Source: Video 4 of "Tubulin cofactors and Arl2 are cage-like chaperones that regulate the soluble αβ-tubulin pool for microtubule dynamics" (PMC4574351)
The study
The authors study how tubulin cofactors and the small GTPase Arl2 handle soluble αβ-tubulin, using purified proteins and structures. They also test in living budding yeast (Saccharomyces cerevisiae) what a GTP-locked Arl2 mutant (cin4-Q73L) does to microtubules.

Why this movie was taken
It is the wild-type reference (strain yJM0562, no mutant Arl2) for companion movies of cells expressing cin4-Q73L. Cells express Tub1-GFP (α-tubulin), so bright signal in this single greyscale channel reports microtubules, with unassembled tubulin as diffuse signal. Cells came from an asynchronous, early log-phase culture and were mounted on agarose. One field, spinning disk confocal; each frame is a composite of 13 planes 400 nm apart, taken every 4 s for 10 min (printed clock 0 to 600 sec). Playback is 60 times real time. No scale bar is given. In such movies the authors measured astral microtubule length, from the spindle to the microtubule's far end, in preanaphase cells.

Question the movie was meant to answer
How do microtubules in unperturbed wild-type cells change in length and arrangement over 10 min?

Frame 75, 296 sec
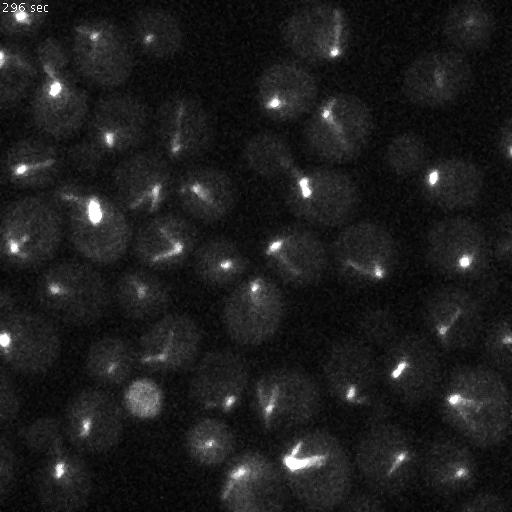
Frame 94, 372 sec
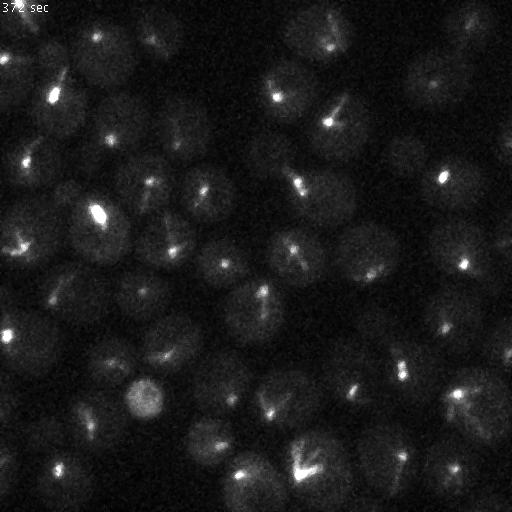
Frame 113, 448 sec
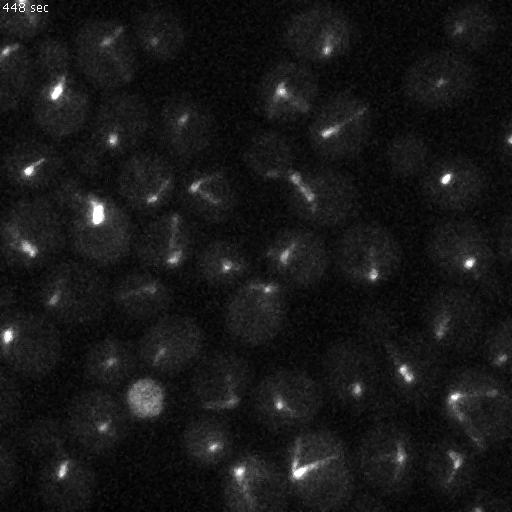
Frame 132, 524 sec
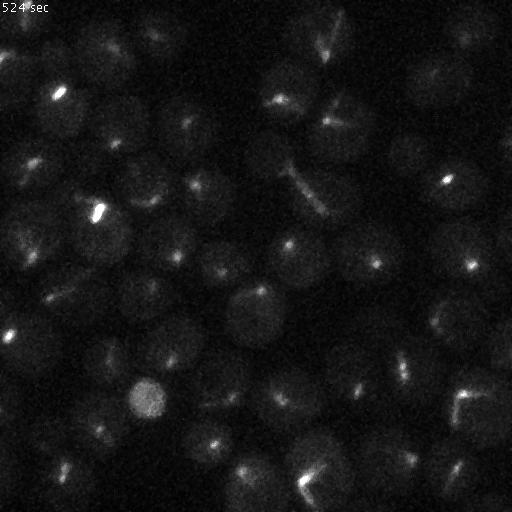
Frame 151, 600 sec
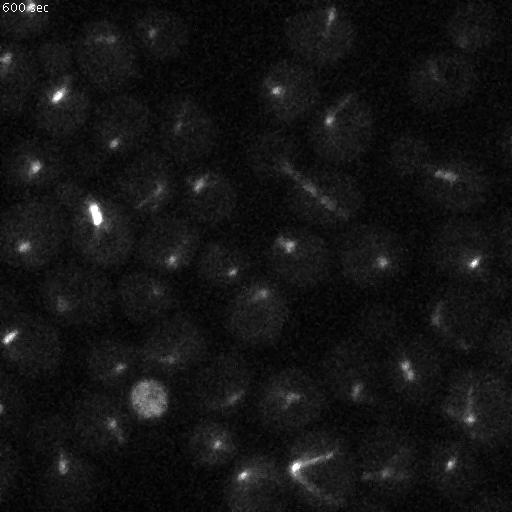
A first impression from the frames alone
Some arms appear and vanish faster than ordinary end dynamics should allow. Seen: a well-extended bud arm is nearly all lost within one 4 sec interval (496-500 sec). Elsewhere, arms crossing much of a cell are lost in 8-12 sec, and one arm reaches the cortex in about three frames. Established: astral plus ends in budding yeast usually grow and shrink at about one to a few micrometres per minute, so an arm of one to two micrometres should take tens of seconds to disappear. Inference: these events may not be simple plus-end catastrophe and growth. Candidates are pivoting into depth, which foreshortens the projection, detachment or breakage near the pole body, sideways merging with another arm, or unusually fast depolymerisation. The choice affects how length traces from such movies should be read.

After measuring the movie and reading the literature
A vanishing yeast microtubule shrank over several frames
In a normal budding yeast cell, a microtubule arm that seems to vanish between two frames in fact lost its signal over about five frames, and a field-wide check found no clear one-frame disappearance among the 12 candidates viewed.

What cannot be tested comes first: the movie is a 2D composite at 4 s with no scale, plus-end marker or pole marker, so no mechanism is shown.

The named arm points from a bright spindle into the bud. Its fitted tip stays at 33-34 px through frame 124, is at 31 px at 125, drops to 19 px at 126, holds at 127, then reaches 15.5 and 10 px (visible). The summed arm signal tells a smoother story: 6991, 5907, 4120, 3024, 1217 over frames 124-128. About a quarter of it goes in the reported interval. The arm was not nearly all lost in 4 s.

At an inferred 0.08 um per pixel this phase runs at 5-6 um/min, against 3-4 um/min for the arm's two earlier shrinkages. The paper's wild-type mean is 3.06, with plotted values up to about 4.7. So the arm is at or slightly above the fast end. Several results speak against a wholly ordinary reading. The 12 px step is the largest of 30 and equals about 14 um/min. Simulated dim arms gave such a step in only 3-13% of retractions. The arm also jumped outward 10 px at 120-121 with little signal gain, which hints at reorientation. Still, gradual signal loss fits shrinkage better than breakage or a sudden burst.

In the large bottom cell, the clear disappearance is at frames 17-18. A 40 px arm is replaced in one frame by a broader fan with an extra arm, and the pole shifts. A swing with sideways merging is the best reading of this one event, but signal accounting is inconclusive. At the cited 28-40 s arms splay and sweep; rates were not measured there.

A field-wide screen gave 14 candidates. Of 12 viewed, 4 were tracer failures, 1 a spindle, 2 retractions over several frames, 3 swings or merges and 2 unclear. None was clearly a single arm lost in one frame without another arm appearing. Videos 5 and 7 gave none either, but the tracer also misses real events, so this is weak.

The nearest opened paper, PMC6754230, already warns that tracking fails for very fast depolymerisation and quick, large pivots, and reports shrinkage of 2.0 +/- 1.4 um/min. PMC3983083 quantifies pivoting and projection bias. Figure 8 of the source paper plots rates over whole phases in preanaphase cells.

Verdict: a real large step, overstated as a one-frame loss, with nothing new left. Raw z stacks at about 1 s would settle the bud event.

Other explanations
Pivot into depth, bud arm (about 10%). For: the composite hides depth; the outward jump at 120-121 with little signal gain suggests that projected length can change by reorientation. Against: signal falls during the loss and the stub does not brighten (inner signal 2177 to 1520); the tip lies beyond the narrowing near y70, so a large swing seems unlikely. A maximum projection need not conserve signal, so this is not excluded.
Breakage or release near the pole (about 10%). For: one large step and a lingering stub. Against: gradual signal loss, no free fragment, recession before the step.
A distinct fast depolymerising state (about 7%). For: single-step rate about three times the highest plotted wild-type rate. Against: gradual signal loss.
Detection error (contributes). For: amplitude 14-23 grey levels; a synthetic 30 px arm of amplitude 22 read 24 +/- 4 px. Against: the step is visible by eye. It explains 4 of the 12 screen hits viewed.
Drift or spliced frames: excluded.

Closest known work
Nearest: PMC6754230 (passages read). 3D-tracked bud-directed microtubules in budding yeast shrink at 2.0 +/- 1.4 um/min (SD); the authors warn that tracking fails when microtubules depolymerise at a very high rate or pivot quickly through large angles. Same: the same two causes of apparent sudden change. Differs: 3D, other markers. Left as new: nothing beyond one illustrative event.
PMC3983083 (passages read): astral microtubules pivot about the pole (27 degrees^2/s at the daughter pole, 0.75-1.25 um arms); real length about 20% above projected length if orientations are isotropic. Differs: mitotic cells, not large multi-arm cells.
PMC6022761 (passages read): wild-type preanaphase depolymerisation 2.80 um/min; long G1 astral arms.
PMC2958848 (passages read): wild-type shrinkage 0.57 um/min; published rates vary widely.

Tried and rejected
Automatic longest-arm tracing: rejected as a rate measure. At least 4 of 12 viewed hits were tracer failures, and it missed the known bud event (it read 10 px already at frame 121). Its 14 losses to 2 gains are not used. Automatic cell-size segmentation failed; diameters were read by eye. Signal conservation in the big cell is inconclusive because of saturation and scatter. Pooled control frames for the arm signal differ by bleaching, so late arm-free frames 130-137 were used. My earlier wording that fast losses in general are mostly shrinkage and swings was dropped: only 5 of 12 viewed hits fit it.

